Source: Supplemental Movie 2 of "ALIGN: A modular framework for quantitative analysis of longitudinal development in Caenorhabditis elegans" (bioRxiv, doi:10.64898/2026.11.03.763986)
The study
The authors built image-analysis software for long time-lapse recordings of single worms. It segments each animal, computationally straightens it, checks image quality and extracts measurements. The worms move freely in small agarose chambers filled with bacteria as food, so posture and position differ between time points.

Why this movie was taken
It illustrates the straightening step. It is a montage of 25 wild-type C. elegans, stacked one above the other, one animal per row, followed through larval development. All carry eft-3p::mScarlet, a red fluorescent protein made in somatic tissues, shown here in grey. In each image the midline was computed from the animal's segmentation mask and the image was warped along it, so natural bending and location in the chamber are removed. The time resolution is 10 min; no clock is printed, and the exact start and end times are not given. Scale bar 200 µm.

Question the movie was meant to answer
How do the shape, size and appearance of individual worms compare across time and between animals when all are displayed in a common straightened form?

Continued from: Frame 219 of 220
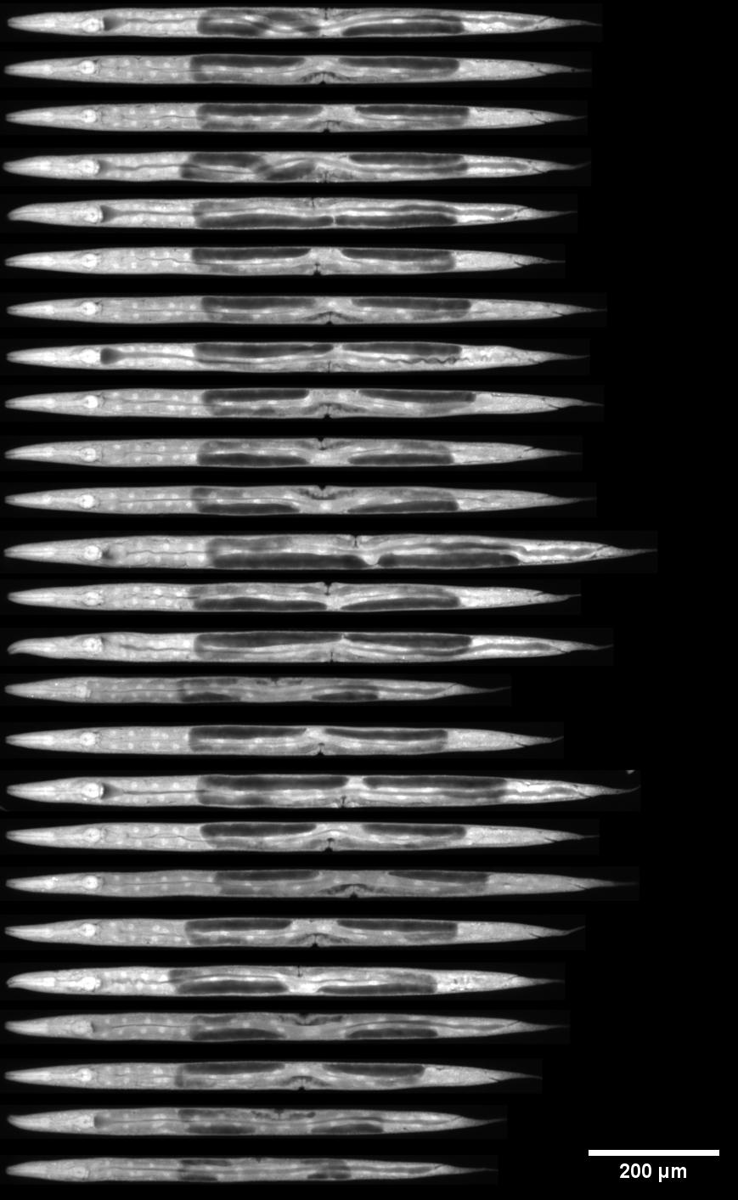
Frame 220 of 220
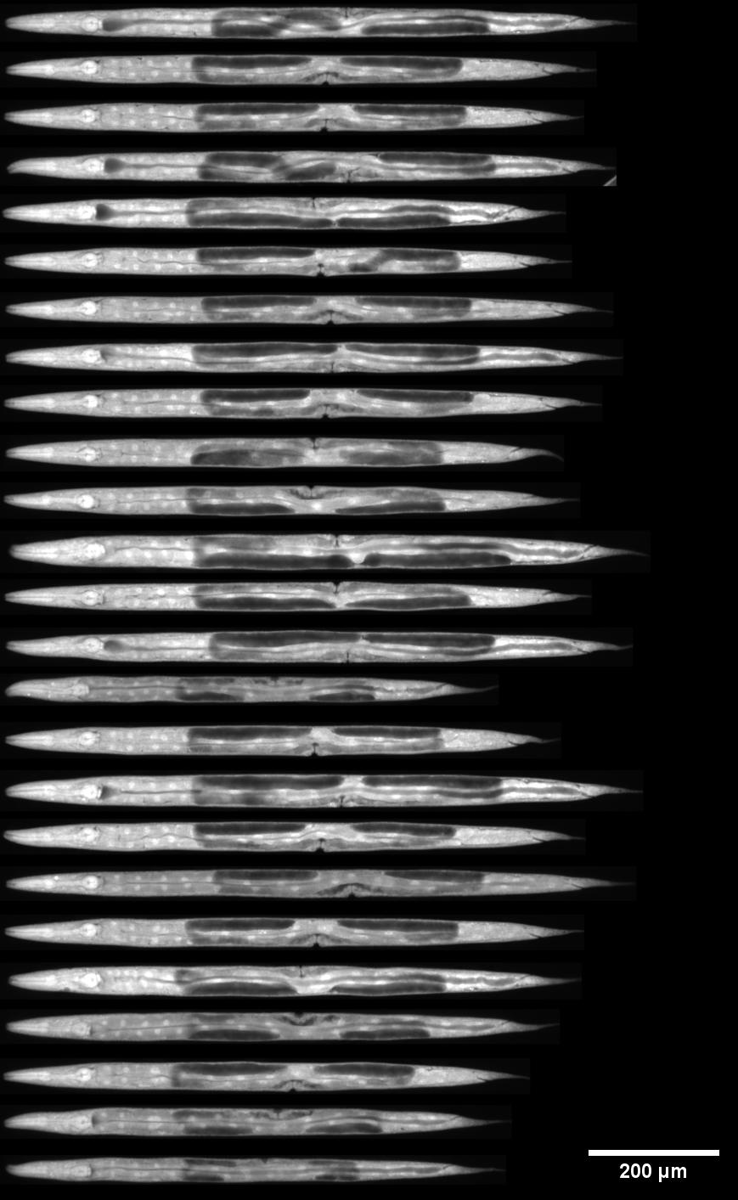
One worm that recently left the L4 molt seems to have been caught between gut contractions. Twenty minutes ago it was already about 945 µm long with a straight, dark gut lumen. Ten minutes ago it measured about 905 µm, with a large dark pocket behind the pharynx and a thin, wavy hind-gut lumen; now it is about 960 µm, the pocket has shrunk and the hind lumen is straight and wide again. This brief reversal is not the first refilling of the gut or growth. In other work, each defecation cycle begins with a contraction near the tail that drives gut contents forward; the program lasts about 5 s and repeats about every 45 s in feeding worms (PMC9492717). That would explain a shortened body, an emptied hind gut and a filled front, but frames 10 min apart cannot confirm it. If correct, this animal had already resumed feeding.

Two other worms with refilled lumens also lengthened by about 40-55 µm, and the anterior pocket darkened in some animals and vanished in the leader, so gut contents shift quickly. Most animals vary by up to about 30 µm in either direction, so smaller changes are unreliable. The abruptly altered gonad outlines in two worms are probably body rotation.

The leader is unchanged at about 1 mm, and the slowest remain in L4: the cohort ends spread across L4 and young adulthood, with no embryos visible.

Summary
*C. elegans* larvae turn bacterial food into growth between molts. Cells enlarge, some lineages divide, and the gonad and vulva form on the same schedule. Over about 36.5 h (220 frames at 10 min), typical length rose from about 205 to 900 µm.

Early growth was steady. Probable molts then appeared as pauses with a faded gut lumen, often a slight shortening, and an abrupt elongation as the lumen returned. The leader left L1 at about 9.5 h and the others at 11-15 h; most left L2 by 23 h, the leader at about 17 h, and L3 by about 28 h, the slowest near 34 h. Typical exits at about 12.5, 20.5 and 27.5 h fit published stage lengths of 13.1, 8.0 and 7.7 h (PMC9170734), so recording probably began near hatching. The leader probably became an adult at about 33.5 h.

The mScarlet-poor germline grew from a spot (4.7-9 h) into two patches (about 16 h in the leader, 19 h in other advanced larvae). Its ends crossed the body at about 23-28 h, and by 36 h the dorsal arms nearly met. The vulva began as a notch, near 24 h in the leader and several hours later in most, opened into an arch and later closed. The worms ended spread across L4 and young adulthood, without visible embryos.

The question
The movie answers this partly. Straightening makes length and anatomy directly comparable: lengths span about 170-255 µm in frame 1 (the shortest probably just hatched) and 765-1000 µm in frame 220. Frames 57, 141 and 191 show a shared layout and sequence, with animals differing mainly in timing. Larvae that were longer at about 1 h left L1 earlier (rank correlation about -0.9), as expected if they had hatched earlier. Starting length says much less about final length (about 0.4): the longest stayed ahead, but the next longest ended below typical, and one initially above-average larva became one of the two shortest. Growth therefore diverges after L1.

Dorsal-ventral orientation is not aligned (frame 191), and body rotation alters gonad outlines. Changes of up to about 30 µm between frames hide small differences; some are probably real body contraction rather than segmentation error. Molts are inferred, and no measurements are plotted.

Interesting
1. Larvae shorten before they leap. In the last half hour or so of most L1 and L2 pauses they lost a few percent of their length, then gained about 30-40 µm within 10 min. The gut lumen returned with this step, and often began to reappear one frame earlier at the L2 and L3 exits. I am confident of the sequence but not of its cause: refeeding, release from the old cuticle or muscle relaxation could all contribute. Imaging every few seconds with fluorescent bacteria and a molting reporter such as *mlt-10* would resolve the order; removing food at molt exit would test whether feeding is needed.

2. Body length and reproductive stage can separate. At the end, one worm of about 960 µm still had an arched vulva, while one of about 860 µm had already closed its vulva. Growth rate and the developmental clock may vary partly independently. I am moderately sure, since rotation can disguise the vulva. Measuring volume alongside a vulval or seam-cell marker would test this.

3. Regular bright spots line the gut (frames 141 and 191). They are probably intestinal nuclei, where mScarlet may accumulate or where granules do not displace it. I am moderately sure. A nuclear ELT-2 marker would test it; if confirmed, the spots could report nuclear growth in single worms.

